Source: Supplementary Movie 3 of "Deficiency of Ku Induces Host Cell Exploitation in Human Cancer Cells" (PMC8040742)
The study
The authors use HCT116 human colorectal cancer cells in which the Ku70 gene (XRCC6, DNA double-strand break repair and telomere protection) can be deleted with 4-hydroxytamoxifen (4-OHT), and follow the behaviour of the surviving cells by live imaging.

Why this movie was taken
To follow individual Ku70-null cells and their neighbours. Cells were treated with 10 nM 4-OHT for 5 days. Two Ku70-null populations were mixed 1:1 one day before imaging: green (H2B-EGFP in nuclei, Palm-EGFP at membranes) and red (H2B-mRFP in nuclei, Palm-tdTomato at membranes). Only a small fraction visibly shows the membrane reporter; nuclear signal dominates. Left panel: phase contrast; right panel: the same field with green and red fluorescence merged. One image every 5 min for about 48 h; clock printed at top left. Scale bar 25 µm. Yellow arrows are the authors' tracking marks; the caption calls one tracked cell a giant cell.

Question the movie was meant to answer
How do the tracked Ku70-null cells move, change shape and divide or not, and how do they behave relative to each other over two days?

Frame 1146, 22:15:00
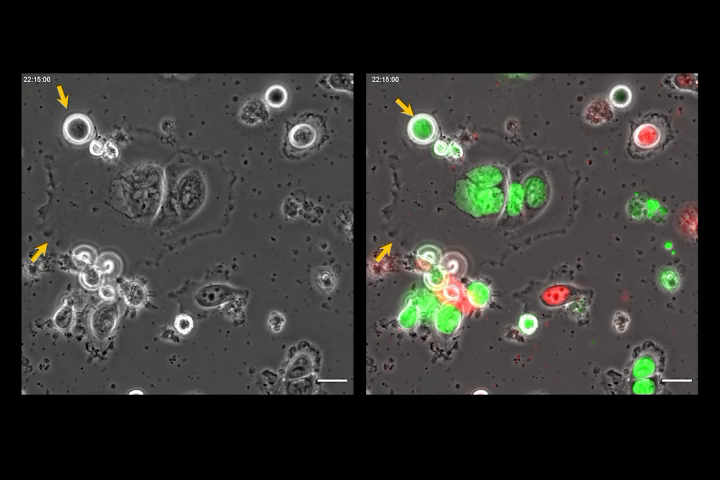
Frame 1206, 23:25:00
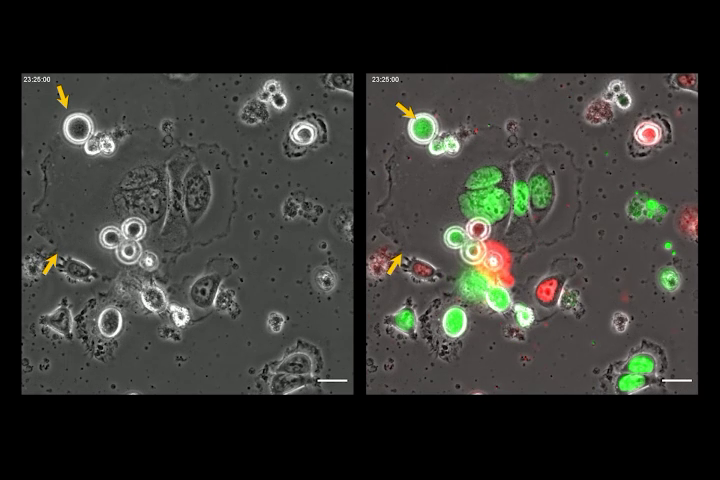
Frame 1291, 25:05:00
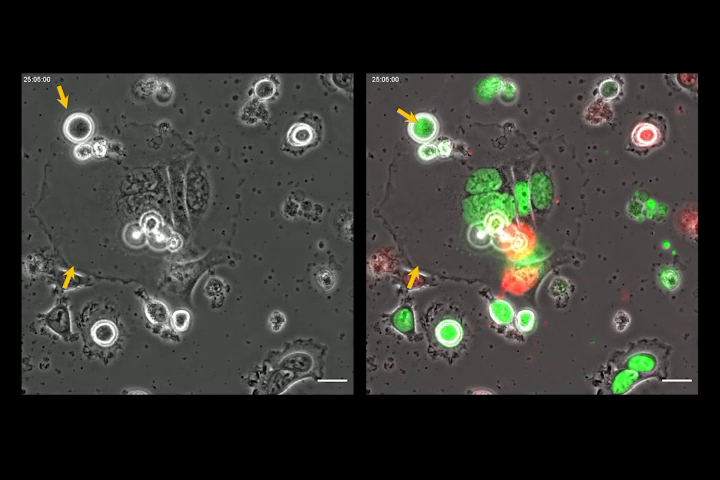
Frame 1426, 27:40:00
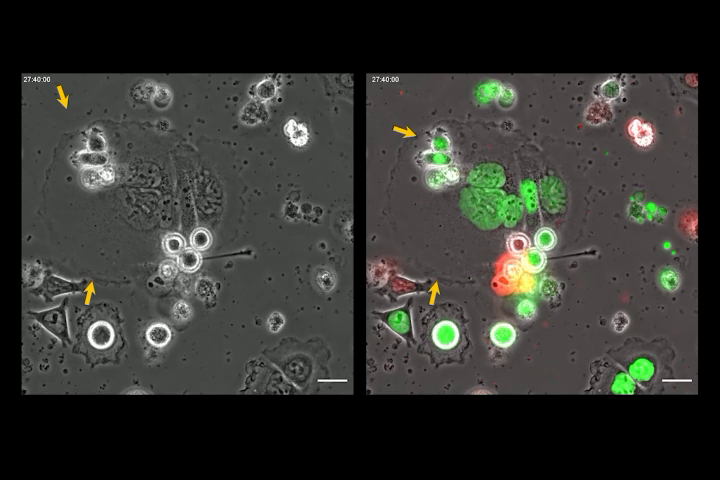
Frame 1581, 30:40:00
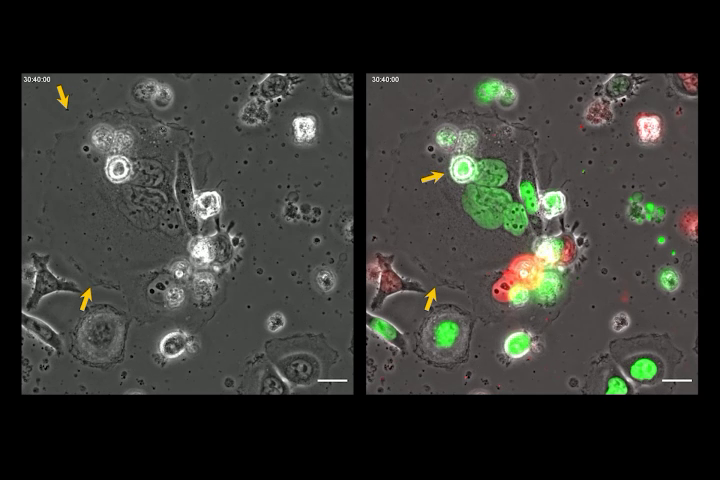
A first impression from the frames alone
A three-way cleavage after about 14 h of rounding reverses completely, all products returning to one cell. Seen: the cell is round from about 11:45, its H2B-EGFP separates into three unequal masses in three bodies at 26:20-26:35, two bodies remain by about 27:05, and one cell with one chromatin mass is present by 30:05. Established: long mitotic arrest and multipolar spindles can end in failed cytokinesis. Inference: the long round state was mitotic arrest, and complete return of a tripolar cleavage makes a polyploid cell in one step. Unusual points are the length of the arrest and that even the small third product rejoined. Not known: whether furrows regressed or closed daughters fused, and whether chromatin bridges held the products together.

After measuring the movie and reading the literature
Three-way cell division collapses back into one
In a culture of cancer cells lacking the DNA-repair protein Ku70, two cells in one movie split three ways and closed up again into one, a result the authors' caption already states for one of them; the 14 hours that cell spent round beforehand cannot be read as arrest in division, because much of the field rounded up too.

What cannot be tested comes first. There is no spindle, midbody, bridge or DNA-content measurement and no Ku70-proficient HCT116 movie. Cause, ploidy and any role for Ku70 are therefore inference.

The event itself is real. A green cell from the Ku70-deleted culture, round since 11:45, blebbed at 26:20 and by 26:30 had three chromatin masses in three bodies, unequal at roughly 56:32:12 by display brightness. From about 27:10 only two chromatin masses were visible although a chromatin-poor lobe lasted to about 28:00; two bodies then shared one outline at 29:45 and were one by about 30:00. The early pooling suggests furrows that never sealed, though overlap in depth could look the same. Two debris bodies were present before and after, but the last step is crowded and the fitted ring shrank, so complete return is likely rather than proven.

It is not new. The authors' caption says cytokinesis failed and three daughters joined together. Their Fig. S3A and S5D,E show two-way versions, and Movie 8 shows a DAOY cell that apparently does a three-part version and ends multinucleated. Figure 1 does not show the event. Late furrow regression caused by chromatin bridges is known in cells with failing telomeres (PMC3343085), a plausible but untested cause here.

The pixels add two things. A second, unmarked cell does the same: three bodies at 19:15-19:20, two at 19:25, one by 20:50, later flat with a lobed nucleus. That makes 2 of about 10-11 round cells in this one field. Its step from three to two coincides with a focus drop, so that step is weaker. The tracked cell stays round to the end, so it is not shown to survive as a polyploid.

Second, the '14 h arrest' should be set aside. Ring counts rise from 6.5 to about 20 and fall back, and Movie 1 also rounds. Both movies lose focus at 19:20; handling such as a medium change is a guess, and the Methods read mention none. Some cells respread afterwards, one without visibly dividing, while others stay round for hours more. Neither rounding nor staying round is therefore a clock for mitosis here; 14.6 h is only an upper limit.

Verdict: observation confirmed, arrest claim unsupported, core result already in the source caption, low interest.

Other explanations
(1) Daughters sealed, then fused: about 12 per cent. For: separate-looking round bodies for up to 1.5-2 h. Against: they never moved apart, and chromatin apparently pooled early (1 cell). (2) Apoptotic blebbing or fragmentation: about 8 per cent for the tracked cell. For: violent blebbing, product refractile to the end, many dying neighbours. Against: smooth H2B mass per body; the second cell survives and spreads. Caspase untested. (3) A product lost or exchanged with debris at the last merge: about 15 per cent. For: crowding 28:45-29:45 and smaller ring afterwards. Against: two debris bodies before and two after. (4) Rounding mainly from culture conditions rather than mitosis: about 65 per cent for most of the 14 h. For: rounding in Movies 1 and 3, neighbours round for hours, one respreading undivided. Against: not every cell rounded, and the tracked and second cells did finally cleave. Temperature, medium and gas were not recorded in what I read. (5) Imaging artefact or splice: under 3 per cent for the tracked cell; the focus drop is seven hours earlier, but it falls inside the second cell's event.

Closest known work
Nearest: PMC8040742 (source, opened): same cell, same event, same reading. Left over here: timings, the second unmarked cell, and the rounding confound; none is a new kind of biology. PMC3343085 (opened): telomere-derived chromatin bridges cause furrow regression 4.6-12.0 h after anaphase in mammary epithelial cells; same class of failure, two-way, bridges imaged; here rejoining is faster and no bridge was resolved. PMC6721694 (opened): heat-stressed cancer cells show cytokinesis failure with bridges, fusion and multipolar division; different trigger. PMC2289843 (opened): H2B-GFP tripolar mitoses with unequal shares and slow mitosis; rejoining not found in passages read. PMC9957731 (opened): giant cancer cells undergo multipolar endomitosis without cytokinesis; similar end state, but without the cleavage into bodies seen here in the passages read. PMC4891019 (abstract only): chrysotile, cytokinesis regression and multipolar mitosis.

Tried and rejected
H2B total after the final merge: rejected, the white phase halo erases green signal. Volume conservation: fitted radii fell after merging, reported as against but not decisive because focus and fitted edge changed. H2B texture as a test of condensed chromosomes: unreadable at this size. 'Stayed round longer than its neighbours, so it was in mitosis': dropped, since several neighbours also stayed round. Ring count: includes debris, used only as a trend. Shared halo drop at 19:20: partly defocus, so not used as proof of a medium change.

